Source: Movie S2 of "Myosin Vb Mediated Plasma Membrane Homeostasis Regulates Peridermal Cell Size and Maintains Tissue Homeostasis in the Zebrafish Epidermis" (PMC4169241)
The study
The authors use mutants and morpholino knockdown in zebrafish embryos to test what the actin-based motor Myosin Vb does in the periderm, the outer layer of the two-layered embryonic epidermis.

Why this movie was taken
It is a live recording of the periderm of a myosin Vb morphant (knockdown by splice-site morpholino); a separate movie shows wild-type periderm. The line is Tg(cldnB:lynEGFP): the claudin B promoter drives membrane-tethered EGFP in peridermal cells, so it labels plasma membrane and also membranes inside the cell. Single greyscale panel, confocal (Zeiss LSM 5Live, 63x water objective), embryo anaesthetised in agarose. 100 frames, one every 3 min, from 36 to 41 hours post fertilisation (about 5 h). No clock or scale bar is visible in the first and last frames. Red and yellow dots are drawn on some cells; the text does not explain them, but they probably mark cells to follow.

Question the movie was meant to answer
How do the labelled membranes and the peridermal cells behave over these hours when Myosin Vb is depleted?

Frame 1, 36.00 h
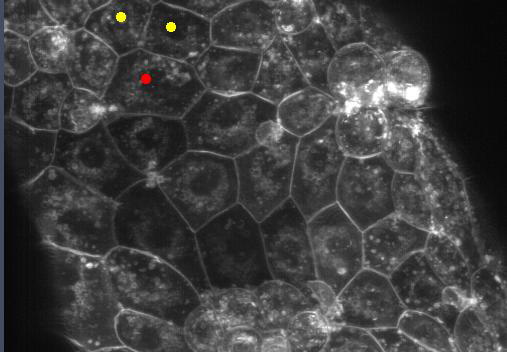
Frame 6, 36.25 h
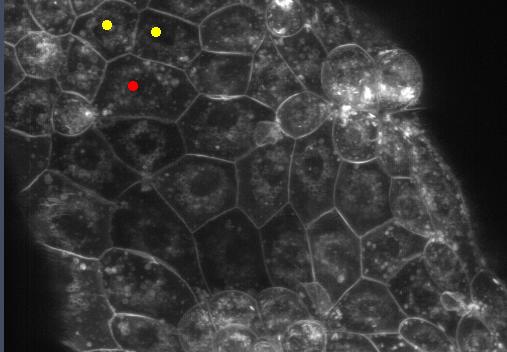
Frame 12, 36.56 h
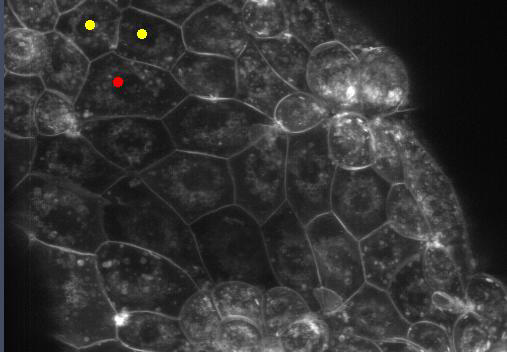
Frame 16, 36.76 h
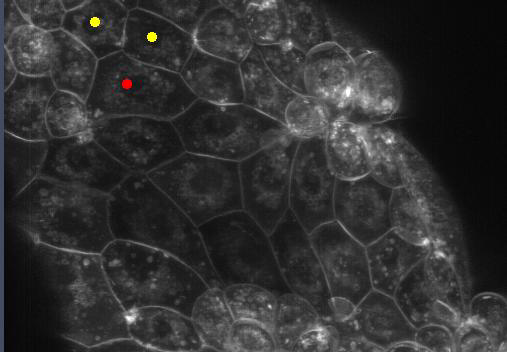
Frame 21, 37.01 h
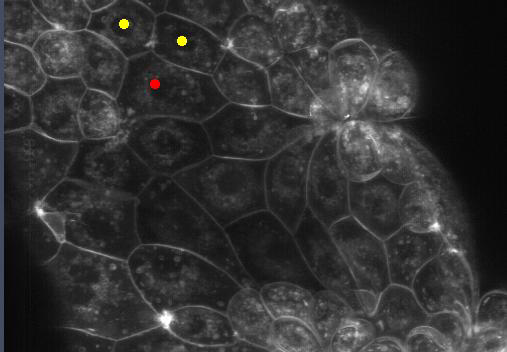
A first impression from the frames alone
The middle marked pair separates steadily although the flanking pair shows no lasting approach. Seen: by eye, the markers on the middle pair end almost twice as far apart as they began, while the flanking markers move slightly closer around 38.3-38.6 h but end at least as far apart as when both first came into view. In a textbook neighbour exchange the flanking cells should approach and gain a contact. Inference: the shared contact may be pulled apart by tension along the pair's axis, with the right-hand cell drawn toward the dome side, rather than lost only by local contraction of that junction. This would change the reading in the notes. The dots are hand-placed and only approximate cell centres.

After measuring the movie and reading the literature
Two skin cells part, then one draws back
In one patch of fish skin lacking Myosin Vb, two neighbouring cells lost their contact while the tissue stretched, then one shifted toward its far side, and the lasting new contact formed with a fifth, unmarked cell.

What cannot be tested comes first: the movie holds no force measurement, and the story rests on one marked event in one embryo.

The two yellow-marked cells move apart, 52 to 89 px between markers, 1.7-fold, with about 2 px jitter. The red markers dip twice but end no closer. Those parts of the observation hold. The yellow cells' shared edge shrinks from 51 px to nothing by frame 54, and three image landscapes agree that it is gone from frame 56. The facing red membranes meet at that time, but this follows from the edge vanishing and is not separate evidence that the red cells approach. Any red-red edge is at most about 7 px and uncertain. The lasting new edge, 16-33 px in all three landscapes at 7 of 7 sampled frames from 76 on, joins the lower red cell to an unmarked fifth cell. Which cells touch between frames 64 and 80 is not resolved.

Was the contact pulled apart? Up to frame 58 the separation is close to what the surrounding cells' stretch predicts (70.4 px observed, 64-71 predicted from frame 40), although from frame 2 to 40 it slightly exceeds the range, and segmented centres, with a leaking mask, give a larger excess. By frame 100 it is 92 px against 65-72 predicted. That later excess coincides with the right cell's marker moving toward the bright knot at its right end, 63 to about 40-47 px, while the left cell keeps its distance. During contact loss itself the right cell approaches neither knot nor dome vertex. So the first reader is partly right: the right cell does shift to that side, but after the contact is lost. Recoil from tension, rounding up, or a marker moving inside the cell would look alike.

In wild-type Movie S1, 0 of 71 contacts are convincingly lost and no pair separates more than 1.28-fold, but it was filmed at a later stage. Movies S3 and S4 were only viewed.

The source paper already says that membrane between neighbours is internalised so that cells change neighbours, citing its movies, and it discusses stress. The figures opened (2, 4, 7, S5, S6) do not plot it. Pulling and stalled corners are known elsewhere, and rosettes are counted in this mutant. What is left as new is the order of events and the fifth cell, in a single case.

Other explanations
1) B under pull from its right side, which also pulls the contact apart (first reader): about 30%. For: B nears its right knot by about 20 px after release while A does not, as a recoil would. Against: no approach to the knot (66 to 63 px) or dome vertex (156 to 161 px) while the contact is lost, frames 40-58; later approach to the dome vertex is shared by A, D and G, so it is not specific. A cell rounding up or a nucleus-placed dot moving inside B could look the same; B's mask leaks, so its true shape was not tested.

2) Active contraction of the A-B contact alone: about 20%. For: early bright spot, steady shortening. Against: separation to frame 58 is mostly matched by tissue stretch. No myosin or ablation data.

3) Passive tissue stretch alone: about 15%. Against: 92 observed vs 65-72 predicted at frame 100, and the tissue axis changes after frame 40.

4) Marker placement or tilt only: about 5%. Jitter 2 px; pixel segmentation shows the contact lost. Tilt could add to the stretch estimate.

Probabilities overlap because 1-3 can act together.

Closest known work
Nearest: PMC4169241 (the source; passages read): the same exchange reported in words. Left as new: its timing, distances, and the unmarked fifth cell.

PMC8496789 (passages read): same morphant periderm; counts rosettes mainly as signs of extrusion and cites the source for rearrangements; the passages read give no contact kinetics.

PMC4775222 (passages read): fly germband, pulling by surrounding cells sets vertex resolution, tested by laser; here no force data.

PMC11500814 (passages read): model of stalled four-way vertices, 15-40 min in fly; here a bright corner lasts hours.

PMC8180261, PMC8211246 (abstracts only): slow, endocytosis-dependent intercalation; delayed T1s.

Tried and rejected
A check segmentation discarded; checks gave no output. B's mask leaks right from about frame 46 and was capped only from frame 60, so its area, elongation and centroid are not used for the conclusion; uncapped values in a check ignored. My first draft treated the closing C-D gap as refuting the reader's no-approach statement; withdrawn, because it is geometrically tied to the shrinking A-B contact. My first draft also dismissed pull on B from the dome vertex alone; the nearer knot gives partial support after release, so that was softened. Other contact changes in a check (F-V, H-K, D-L, G-T) flicker and were not counted.

